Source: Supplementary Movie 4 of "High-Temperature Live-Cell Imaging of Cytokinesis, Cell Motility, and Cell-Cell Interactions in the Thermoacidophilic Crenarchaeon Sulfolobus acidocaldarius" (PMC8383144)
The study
The authors set up a heated chamber and heated oil-immersion objective to film live cells of a heat- and acid-loving archaeon near its growth temperature, and describe how the cells divide, move and behave around each other.

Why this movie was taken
It is part of the description of how surface-adhered cells behave around other cells. The cells are wild type (strain DSM 639), unsynchronised and untreated, in conditioned Brock's medium at 75°C, on an uncoated glass coverslip streaked with patches of gelled medium (Gelrite) to help attachment. Single panel, differential interference contrast (DIC) with green light, 100X objective plus 1.5X lens. There is no fluorescent marker: the bright and dark sides of each cell are DIC shading, not a label. One frame every 10 s; the printed clock (read as h:min:s) runs from 0 to 13 min. Scale bar 2 µm.

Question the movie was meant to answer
How do the position, shape and contacts of a cell on the surface behave over time when other cells are nearby?

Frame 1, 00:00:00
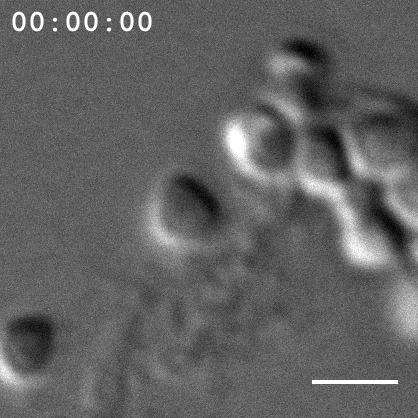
These are wild-type Sulfolobus acidocaldarius cells, archaea that grow near 75°C in acid, settled on glass beside a cluster of their own kind. Each cell is a membrane of tetraether lipids inside a protein S-layer lattice, with no rigid peptidoglycan wall, so its outline can probably yield somewhat at contacts. From other work, the species carries archaella for swimming, Aap pili that adhere and, by retracting, drive twitching over glass (PMC11178785), threads that affect attachment, and Ups pili that assemble after UV damage and draw cells together for DNA exchange. None of these filaments can be resolved here by DIC, which shows only gradients in optical path.

The experiment asks whether a cell that has neighbours stays anchored, creeps, deforms, or makes and breaks contacts over 13 minutes.

At the start, one roughly 1.6 µm cell sits alone, separated from the cluster by a gap narrower than a cell; its side facing the cluster is already nearly straight, so that straightness needs no contact. A second isolated cell lies farther away. In the cluster, a rounded cell at the near margin abuts its neighbours. A high-contrast spot on its outer flank and a second arc inside its outline suggest that another cell partly overlies it. Some cells behind are blurred, so probably lie above the focal plane. The faint texture below the lone cell is probably Gelrite. One frame cannot tell attachment from motion, or touching from true adhesion.

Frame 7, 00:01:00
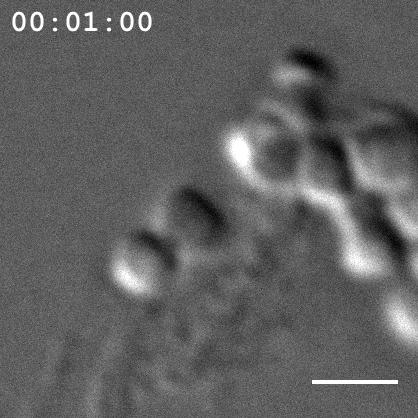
The more distant isolated cell gives up its place and settles against the lone cell, so its attachment to the glass was weak or reversible. It shifts slightly by 20 s, is well on the way at 30 s and reaches its neighbour by 40 s, assuming it is one cell across the 10 s gaps. A few micrometres in that time needs no guided swimming, since a freed cell this small in hot, thin medium could diffuse that far. Twitching by Aap pilus retraction, which carries glass-adhered cells of this species in jerky, undirected steps (PMC11178785), could also contribute, as could convection.

Once there, it stays beside the neighbour but keeps shifting to and fro, and its changing shading suggests it tilts or bobs in height. That fits a loose hold, probably through pili or S-layer contact, rather than firm adhesion. The lone cell holds its place relative to the cluster, allowing for a small common drift, so it is probably anchored. Near the cluster's far edge, a blurred cell appears briefly at 10 s, perhaps a loosely tethered cell swinging out and back, or a passer-by.

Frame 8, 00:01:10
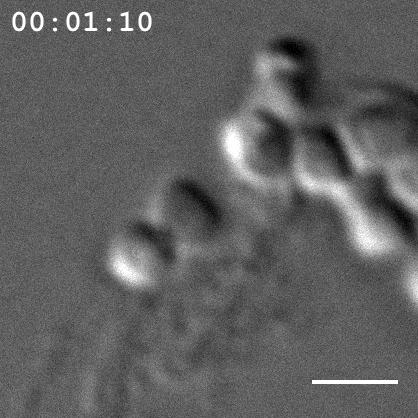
The cluster pivots as a connected raft, so its cells hold each other more tightly than most of them hold the glass. Relative to the lone cell and the Gelrite texture, which share only a small common drift, the rounded cell at the cluster's near margin barely moves. Cells on either side of it swing in the same rotational sense, by roughly 8°. Displacement grows with distance from this cell, from about 0.15 µm in its immediate raft neighbour to about 0.5 µm near the visible lower end of the chain, as expected of turning about a hinge rather than each cell creeping alone. The rounded cell is therefore probably at or near a surface anchor, though the anchor itself cannot be seen.

Convection, thermal motion or pilus retraction could turn such a loosely held raft; none is shown. Borders beside the rounded cell look clearer, perhaps because cells tilted or separated slightly.

The visiting cell stays against the lone cell and moves with it, so their contact, or a shared hold on the surface, persists.

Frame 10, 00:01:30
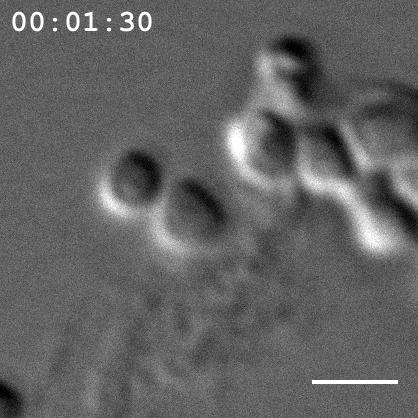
The visiting cell swings around the lone cell without leaving it, so whatever holds the pair together keeps them close but lets the contact point move. It ends roughly 65° farther around its neighbour's flank after 20 s, while the spacing between cell centres stays near 1.6 to 1.7 µm. With 10 s between frames only its net position is known: in a companion recording taken every second, a loose cell beside an attached one changed bearing by more than 50° within a second, so this one may have wandered back and forth in between. The lone cell keeps its place and the direction of its long axis apart from the small common drift, so the pair is not turning as one rigid body. This strengthens the case that the lone cell is anchored and the visitor is not held firmly to the glass.

A short, flexible tether, perhaps pili, or S-layer surfaces that slide or roll against each other would both fit; thermal motion could drive it, with pilus retraction possibly helping. The visitor's changed shading suggests it also shifted in height.

The raft mostly just drifts, although the cell at its lower end moves out of view. A new cell enters at the far side of the Gelrite texture, still out of reach of the pair.

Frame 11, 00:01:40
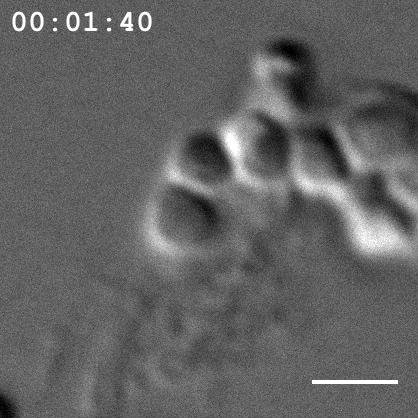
The visiting cell keeps swinging around the lone cell and now lodges in the gap beside the raft's rounded marginal cell, so one loosely held cell bridges two neighbours that seem to be anchored. Assuming it is the same cell across the 10 s gap, its net turn is roughly 70°, by a path that cannot be seen, while the centre spacing stays near 1.5 µm. That again favours a hold that keeps the pair close while the contact point slides or rolls. The lone cell and the rounded cell move only with the common drift, so neither was visibly pulled toward the visitor. The raft's lower chain stays in the position it swung to at 1:10.

Thermal motion around a short tether could carry it here; pili catching and retracting from the rounded cell are possible but unproven. The border between the visitor and the lone cell looks straight where the lone cell's outline was curved before, perhaps because the flexible envelopes yield at contact. On the rounded cell's side, the high-contrast spot that has been there from the start makes its outline unreliable. Whether the new contact is adhesion or merely crowding depends on how long it lasts.

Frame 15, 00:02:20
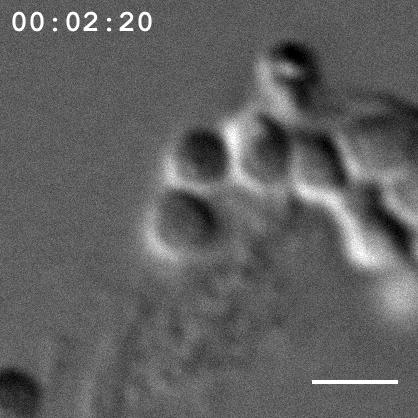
The visiting cell loses and regains its place beside the rounded marginal cell while staying close to the lone cell, so its hold on the raft is weaker or more easily reversed. If it is the same cell across the gaps, it swings back about 35° around the lone cell by 1:50, opening a clear gap, then returns by 2:00 and settles closer through 2:20. Centre spacing to the lone cell stays near 1.6 µm, and neither anchored neighbour visibly follows it. Thermal motion on a short tether would explain this; pilus catch and release is possible.

The rounded cell's flank looks curved at 1:50 and straighter as contact resumes, but the high-contrast spot on that flank dims and spreads in the same frame and then returns. A change in a cell overlapping the rounded one could therefore account for much of the apparent reshaping, and the case for a yielding envelope is weak here.

Another cell appears near the raft's upper cell at 1:50 and is gone by 2:00, so proximity alone need not bring capture. The raft's lower chain turns gradually back toward its original orientation, as a cell group on a flexible anchor would, and a blurred cell appears at its end by 2:20, perhaps the one that left view. The newcomer beyond the Gelrite jitters but stays, suggesting a loose hold.

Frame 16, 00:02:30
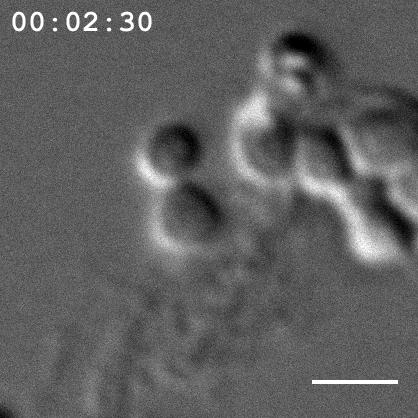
The visiting cell lets go of the raft's rounded marginal cell again but keeps its hold on the lone cell, so the bridge, which had lasted roughly 20 s, was weak contact or crowding rather than lasting adhesion. It swings roughly 20 to 25° back around the lone cell at an unchanged centre spacing near 1.6 µm, opening a gap of roughly 0.7 µm. The two anchored cells share only the common drift, so neither is dragged along. A second release on the same side fits thermal motion about a short tether, though pilus release remains possible.

The high-contrast spot leaves the rounded cell's outer flank and appears about a micrometre away, at its junction with the raft's upper cell, whose shading changes in the same frame. A member of the upper group lying partly over the rounded cell and swinging across it would do this; tilting of both cells is the alternative. The rounded cell's freed flank is curved again, but it has lost the spot as well as the visitor, so its rounding is poor evidence for an elastic envelope.

The blurred cell at the lower chain's end is gone, and the newcomer beyond the Gelrite moves against the drift, almost out of view, so both were loosely held at most.

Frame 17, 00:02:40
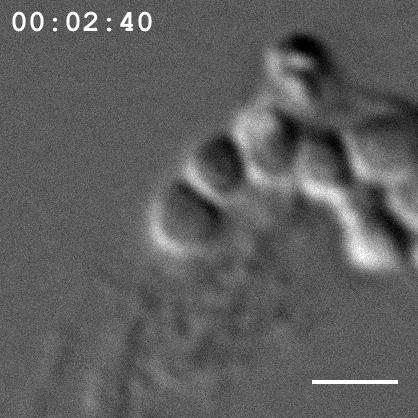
The visiting cell swings back into the notch and bridges the two anchored cells a third time, so its hold on the lone cell acts as a pivot that keeps returning it to the raft. Its net turn is roughly 40° around the lone cell in 10 s, closing the 0.7 µm gap, while the lone cell and the rounded marginal cell stay nearly in place.

The visitor was nearly round when free but now looks wedge-shaped, with straight faces against both neighbours, and its centre spacing to the lone cell drops from about 1.6 to 1.35 µm. The lone cell's border facing it recedes by about 0.1 µm, although that side was already straight before any contact. The visitor's own change is the best sign so far of a yielding envelope, though a height change with DIC overlap could mimic it. Thermal motion could bring the visitor here; if the deformation is real, adhesion spreading the contacts or pilus retraction probably helps hold it.

The raft's lower chain completes its return to the orientation it had before 1:10, so the earlier swing was reversible, while the newcomer beyond the Gelrite has left view.

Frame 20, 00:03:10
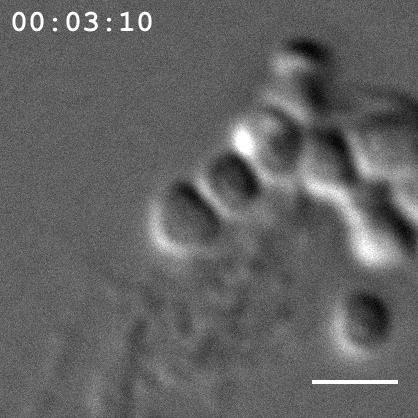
The visiting cell keeps both neighbours while rolling or sliding deeper between them, so its third bridge to the raft has lasted at least 30 s, the longest yet. It swings roughly 25° around the lone cell toward the Gelrite side, mostly after 2:50, at a spacing near 1.4 µm. The rounded cell holds its place. The lone cell's border facing the visitor has receded by about 0.2 µm since the visitor was free, while its far edge has shifted by 0.1 µm or less in the same direction, as if the visitor presses into or rides over its margin and nudges it slightly. The slower creep fits stickier contacts or confinement by two neighbours, with pili possibly helping.

The high-contrast spot returns to the rounded marginal cell's outer flank from 2:50, where it had sat from the first frame until the visitor's early encounters, and the upper cell regains the shading it had then. Something that leaves and returns to the same place together with the upper cell is unlikely to be a new bulge of the rounded cell; it is more probably the edge of an upper-group cell lying partly over it, swinging between two positions. DIC alone cannot exclude tilting.

A sharply focused cell appears below the raft's lower end between 3:00 and 3:10, still separated by a gap. It probably drifted or swam in near the glass, and may be the newcomer that left view. Whether it attaches is not yet shown.

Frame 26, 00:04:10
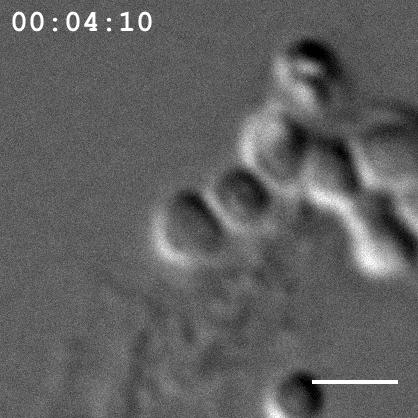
The visiting cell has stopped swinging and keeps both neighbours for the whole minute, so its bridge, now at least 90 s old, behaves more like adhesion or confinement in the notch than a brief collision. It turns only about 10° further around the lone cell, centre spacing stays near 1.4 µm, and its facing borders remain fairly straight. Two weak contacts sharing one cell would probably suppress thermal swinging; pili may add to the hold.

Above it, the raft's upper group keeps moving. The high-contrast spot fades from the rounded marginal cell's outer flank by 3:30, shows at the junction with the upper cell at 3:40, is back on the flank at 4:00 and fades again by 4:10, each time as the upper cell changes its shading. The two sites lie about 1.2 µm apart, so a cell of the upper group probably overlies the rounded cell and swings to and fro across it on a flexible hold; both cells rocking together would be the alternative.

The cell below the raft does not attach. A cell, perhaps the same one, wanders several micrometres between frames and then in and out of view, moving irregularly as diffusion or swimming would allow.

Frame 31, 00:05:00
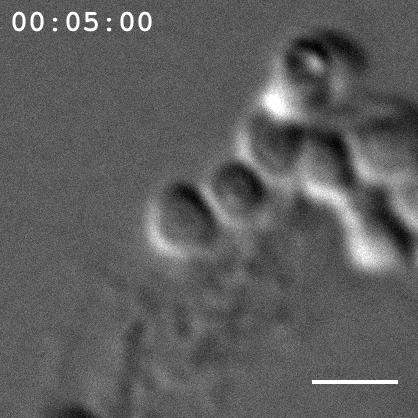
The visiting cell stays wedged between the lone cell and the raft's rounded marginal cell. The bridge is now about 140 s old, with centre spacing to the lone cell still near 1.4 µm and only common drift, which strengthens the case for adhesion or confinement over collision.

Movement persists at the rounded cell's other contact, with the upper cell. The high-contrast spot shifts from the rounded cell's flank to that junction by 4:30, holds there until 4:50, then intensifies at 5:00 as the upper cell's shading splits into two nested arcs. Nested arcs fit two cells overlapping in height, so the overlying cell has probably swung off the flank and now dwells at the junction, longer than on its earlier visits. Tilting remains possible, and division cannot be inferred from the arcs.

At 4:20 a cell lies against the raft's lower end, but by 4:30 the end looks as before. A free cell, possibly the same one, lies below it, then just beneath the end at 4:40, and is gone by 4:50. A further cell shows at the edge of view beyond the Gelrite and keeps its place relative to the gel, so it is probably held there, and drift alone brings it in and out of view. Encounters are thus frequent, but capture is not automatic.

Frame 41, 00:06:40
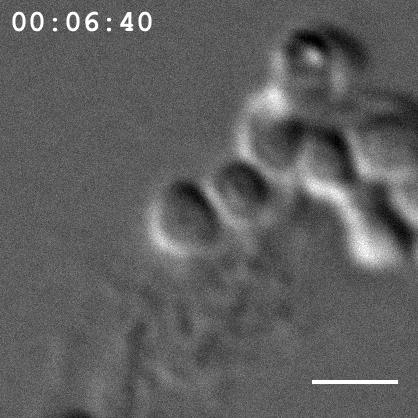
The raft's rounded marginal cell and its upper neighbour keep a flexible contact that holds one arrangement, flips briefly into another and comes back. The high-contrast spot at their junction persists through 5:50 and fades by 6:00. At 6:20 it is on the rounded cell's outer flank instead, while the upper cell loses its outer arc and looks more compact. By 6:40 both arcs and a weaker junction spot are back. The same two positions recur, more than a micrometre apart, so an upper-group cell probably lies over the rounded cell and swings across it and back; tilting of both cells together is the alternative, which DIC cannot exclude.

The rounded cell's base barely shifts, consistent with anchoring, and the flip does not dislodge the visiting cell, whose bridge is now about 4 minutes old. The visitor turns only around 5° toward the Gelrite, at roughly 1.4 µm spacing, and looks slightly elongated along its border with the lone cell, so its contacts may be spreading. The raft's lower chain stays still, with no visitor seen joining it.

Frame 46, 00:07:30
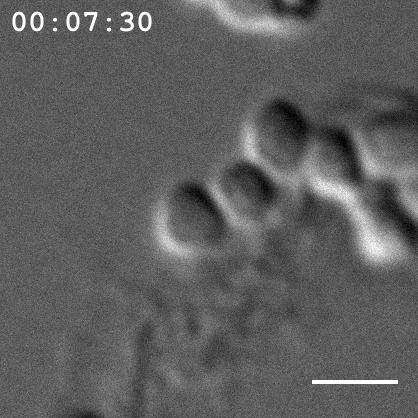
The raft loses its upper part: the upper cell turns out to be at least two linked cells, which swing out and then break from the rounded marginal cell while staying close together. The overlapping shading barely changes from 6:50 to 7:10. By 7:20 a small cell sits at the rounded cell's tip with a second beyond it, and by 7:30 the group is roughly 1.5 µm clear, partly out of view.

A long hold followed by release within about 20 s suggests that few surface links remained. Thermal motion, flow or pilus retraction could have pulled the group free. The rounded cell keeps its place and its raft neighbour, so its anchorage outlasted this contact.

The high-contrast spot leaves with the group: at 7:20 it is the edge of the small cell at the tip, and the rounded cell beneath is now a complete oval without it. This supports the view that the small cell had been lying over the rounded cell and swinging across it before it let go.

The visiting cell's bridge, nearly 5 minutes old, is undisturbed, showing that neighbouring contacts can fail independently.

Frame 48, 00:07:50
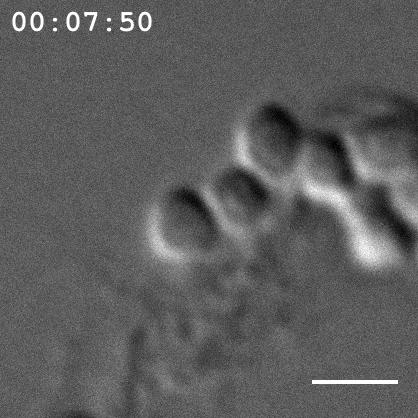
The detached upper group keeps moving away and does not come back, so its break from the rounded marginal cell was complete, not a swing on a long tether, at least so far. By 7:40 it has backed off roughly another 0.5 µm, with only its lower edge still in view, and by 7:50 it has gone, leaving more than 2 µm of clear space. Its retreat is slower than the initial jump, as loose diffusion or gentle flow would allow; archaella cannot be excluded. The small common drift cannot explain its final exit, because the remaining cells and Gelrite shift the other way.

Losing that group leaves the rest mechanically undisturbed. The rounded cell, its raft neighbour and the lower chain keep their relative positions, moving only with the drift, so the departed cells were not needed to hold the raft in place. The visiting cell stays wedged at about 1.4 µm from the lone cell, its bridge now just over 5 minutes old.

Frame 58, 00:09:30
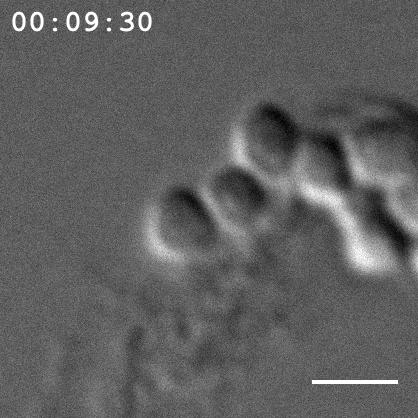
The remaining assembly has settled: for 100 s the lone cell, the visiting cell, the rounded marginal cell and its raft neighbour keep their relative places, moving little beyond a common drift. The visitor's bridge is now nearly 7 minutes old. It still sits about 1.4 µm from the lone cell with straight facing borders, so the free swinging of the first minutes has not returned. Holding on two sides, perhaps with pili or S-layer contacts reinforced over time, would suppress thermal motion, but simple confinement in the notch remains possible.

The rounded cell keeps its oval outline and the surface it lost contact on stays unoccupied, so the departed group has neither returned nor been replaced. The raft's lower chain shifts by only about 0.1 µm, far less than its early swings, suggesting that it too is better held now, though the cause cannot be seen.

The cell that had kept one place at the edge of view beyond the Gelrite for about four minutes is gone by 8:40, since drift later brings that place into view empty; its hold was therefore reversible. The edge showing beside the chain's lower end at 9:20 to 9:30 is more probably a raft cell than a newcomer, because it comes into view whenever drift carries the raft inward, as it did earlier.

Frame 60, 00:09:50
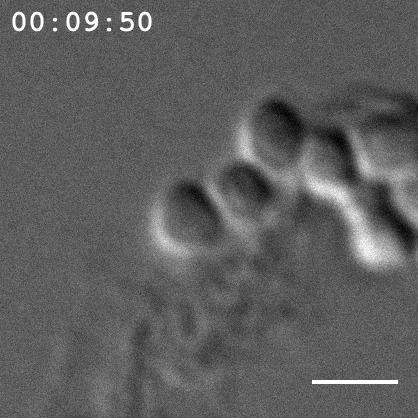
The attached assembly keeps its arrangement, while a loose cell passes without joining it. The lone cell, the visiting cell, the rounded marginal cell and its raft neighbour all move about 0.2 µm in the same direction, mostly after 9:40. The Gelrite texture moves with them, so this is common drift and not cells creeping. The visitor remains wedged at about 1.4 µm from the lone cell. Its bridge is now just over 7 minutes old, which fits lasting adhesion or confinement without separating them.

A blurred cell edge appears beyond the raft's far upper side at 9:40 and is gone by 9:50. The drift is too small to explain that exit, so this cell was probably swimming or diffusing past, above the focal plane. The edge beside the lower chain persists to 9:40 and then leaves view as drift carries the raft outward, as expected of a raft cell that keeps its place.

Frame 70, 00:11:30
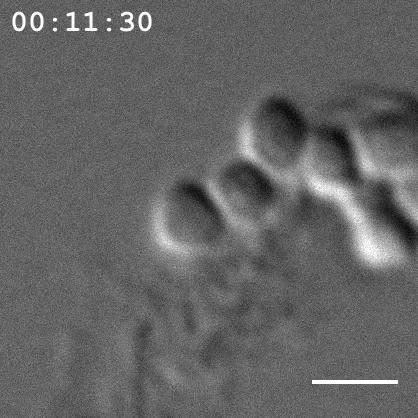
The attached assembly holds its arrangement for another 100 s, so the contacts left after the upper group's departure are long-lived compared with those of the first minutes. The lone cell, the visiting cell, the rounded marginal cell and its raft neighbour shift back and forth by about 0.2 µm at most, and the Gelrite texture shifts with them, so this is common drift and not creeping. The visitor's bridge is now nearly 9 minutes old at an unchanged spacing of about 1.4 µm. It did not slip even briefly in the frames seen here, which fits contacts on two sides suppressing thermal swinging, though adhesion and confinement in the notch still cannot be separated.

The raft's lower chain also stays still, unlike its early swings, so it is probably better held now. The rounded cell's freed flank remains empty, and no loose cell is seen approaching. No cell visibly grows or divides, as expected over 100 s for a species that, from other work, takes hours to double.

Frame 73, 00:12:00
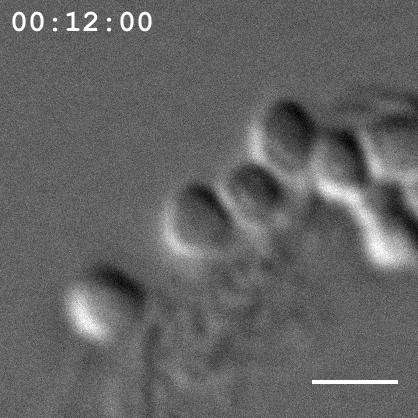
A loose cell comes down from the medium to the glass and explores the open side of the lone cell without attaching to it. At 11:40 it is a blur beyond the Gelrite, so probably above the focal plane. By 11:50 it has moved about 2 µm and come into sharper focus less than a micrometre from the lone cell's edge. By 12:00 it has backed off by roughly 0.7 µm relative to its neighbours, toward the Gelrite edge. Assuming it is one cell throughout, this second step is small for a free cell, which in water this hot would typically diffuse several micrometres in 10 s, so a weak hold on glass or gel, perhaps through pili, is likely, although one short step can occur by chance. Its reversal shows that coming close did not produce immediate capture.

The lone cell does not move toward the newcomer. It shares only a drift of about 0.2 µm with the raft and Gelrite, and the visiting cell's bridge, now more than 9 minutes old, keeps its 1.4 µm spacing.

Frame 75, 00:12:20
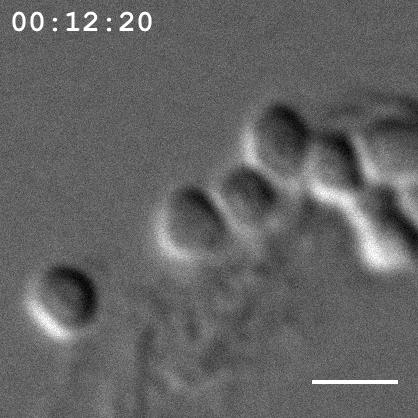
The newcomer pauses near the Gelrite edge and then moves farther from the lone cell, so its approach did not lead to capture. Between 12:00 and 12:10 it shifts only with the common drift of its neighbours and the gel, less than 0.1 µm relative to them, which a freely diffusing cell would rarely do; it is probably held to glass or gel. By 12:20 it has moved roughly 0.9 µm relative to them, away from both the Gelrite edge and the lone cell, widening its centre spacing to the lone cell from roughly 2.8 to 3.5 µm. Any hold was therefore slack or changed its attachment points; release of one pilus and retraction of another would give such a stop and start, as Aap pili do in this species' twitching (PMC11178785), but none is seen here. Its rounder, more sharply shaded outline now resembles that of the attached cells, so it probably changed height toward their focal plane.

The visiting cell keeps its bridge, now about 9 min 40 s old, at a spacing near 1.4 µm, and the raft moves only with the drift.

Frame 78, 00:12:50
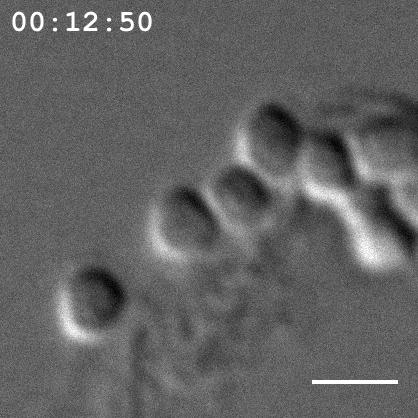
The newcomer swings back toward the Gelrite edge and lingers there, so its retreat at 12:20 was not a final departure. By 12:30 it has closed its centre spacing to the lone cell from about 3.5 to roughly 2.8 µm. By 12:40 it shifts sideways roughly 0.5 µm at nearly the same spacing, and by 12:50 it barely moves relative to its neighbours and the gel. It has returned to about the spacing of its earlier pause. Steps of under a micrometre, repeated for a minute, are far shorter than free diffusion would give in this medium, so the cell is probably held to gel or glass on a slack tether or by pili that catch and retract; which of these acts cannot be seen. Its outline stays sharp, so it remains near the attached cells' focal plane.

Clear medium still separates it from the lone cell, which follows only the common back-and-forth drift: nearness alone again brings no contact. The visiting cell remains wedged about 1.4 µm from the lone cell, its bridge now just over 10 minutes old, and the raft keeps its arrangement.

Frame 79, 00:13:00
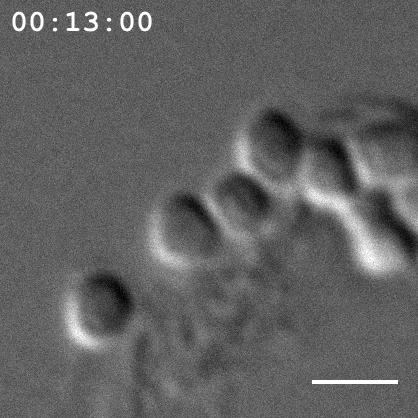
The newcomer stays near the Gelrite edge and edges toward the lone cell by only about 0.15 to 0.2 µm once the common drift is removed, a much smaller step than its earlier swings. Open medium still separates the two, so no contact forms by the end. A second small step in a row fits a hold on gel or glass, probably through pili; unhindered diffusion would have carried it several micrometres.

The attached cells only drift together by about 0.15 µm, as does the gel. The visiting cell ends wedged at about 1.4 µm from the lone cell, its third bridge now about 10 min 20 s old.

Over the 13 minutes, contacts varied widely in lifetime: some encounters ended at once, the upper group broke away after minutes, and the two-sided bridge persisted. Adhesion and confinement remain unseparated there, and nothing here identifies the molecules responsible.

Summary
Sulfolobus acidocaldarius cells on glass form a loose assembly whose contacts with each other and with the surface differ widely in strength. A lone cell and the rounded cell at a raft's margin stayed within about 0.2 µm of their places apart from common drift, so both were probably anchored. A second isolated cell left its spot at about 0:30, reached the lone cell by 0:40 and swung around it at nearly constant spacing. It met the rounded cell at 1:40, 2:00 and 2:40. After the third meeting it stayed wedged between the two until 13:00, so having two neighbours probably suppressed its swinging. The raft turned by about 8° at 1:10 and returned to its first orientation by 2:40, then quietened. A small cell of the raft's upper group probably lay over the rounded cell and swung across it for minutes; the group broke away between 7:20 and 7:30 and was gone by 7:50 without dislodging the rest. Other cells came and went; one lingered near the Gelrite edge from 11:50, in steps too short for free diffusion, without touching the lone cell. In other work, retracting Aap pili move this species over glass, and archaella are not needed for it (PMC11178785). Pili, S-layer contact and thermal motion are plausible here, but none is shown directly.

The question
The movie answers this partly. Position is clear: anchored cells hold their places while a loosely held cell relocates, swings around a neighbour and becomes confined (0:30 to 2:40, then to 13:00). Contacts range from about 10 to 20 s (1:40, 2:00 to 2:20) to more than 10 min, and one old contact fails at 7:20 to 7:30. Nearness alone does not produce contact (11:50 to 13:00). Shape is the least certain: the visitor changes from round to wedge-shaped at 2:40 and the lone cell's facing border recedes by about 0.2 µm by 3:10, but that border was straight before any contact, and the rounded cell's changes are confounded by the cell overlapping it. With one field, 10 s intervals and no label, the movie shows net positions rather than paths, and cannot separate adhesion from confinement or identify the filaments involved.

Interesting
1. The visiting cell swung freely beside one neighbour but stopped once lodged between two. Contacts may reinforce each other or strengthen with time, or the notch may simply confine the cell. The change is clear, its cause uncertain, and it is one cell. Tracking many cells with one or two neighbours at one frame per second or faster, in wild type and in Aap-pilus, thread and archaellum mutants, would test this.

2. The upper group's cells left together after minutes in which one of them repeatedly swung about 1.2 µm between two positions on the rounded cell. Their mutual links probably outlasted their link to the rounded cell. They could be recently divided sisters or linked by pili. The joint departure is fairly secure, the overlap probable, the kinship a guess. Imaging at several heights, following lineages from division, and applying controlled flow would test it.

3. The visiting cell became wedge-shaped when it lodged between two cells. This could mean that the S-layer envelope yields elastically. Confidence is low, because height changes alter DIC shading. Three-dimensional imaging with a heat-stable membrane dye, comparing wild type with S-layer mutants, would decide.

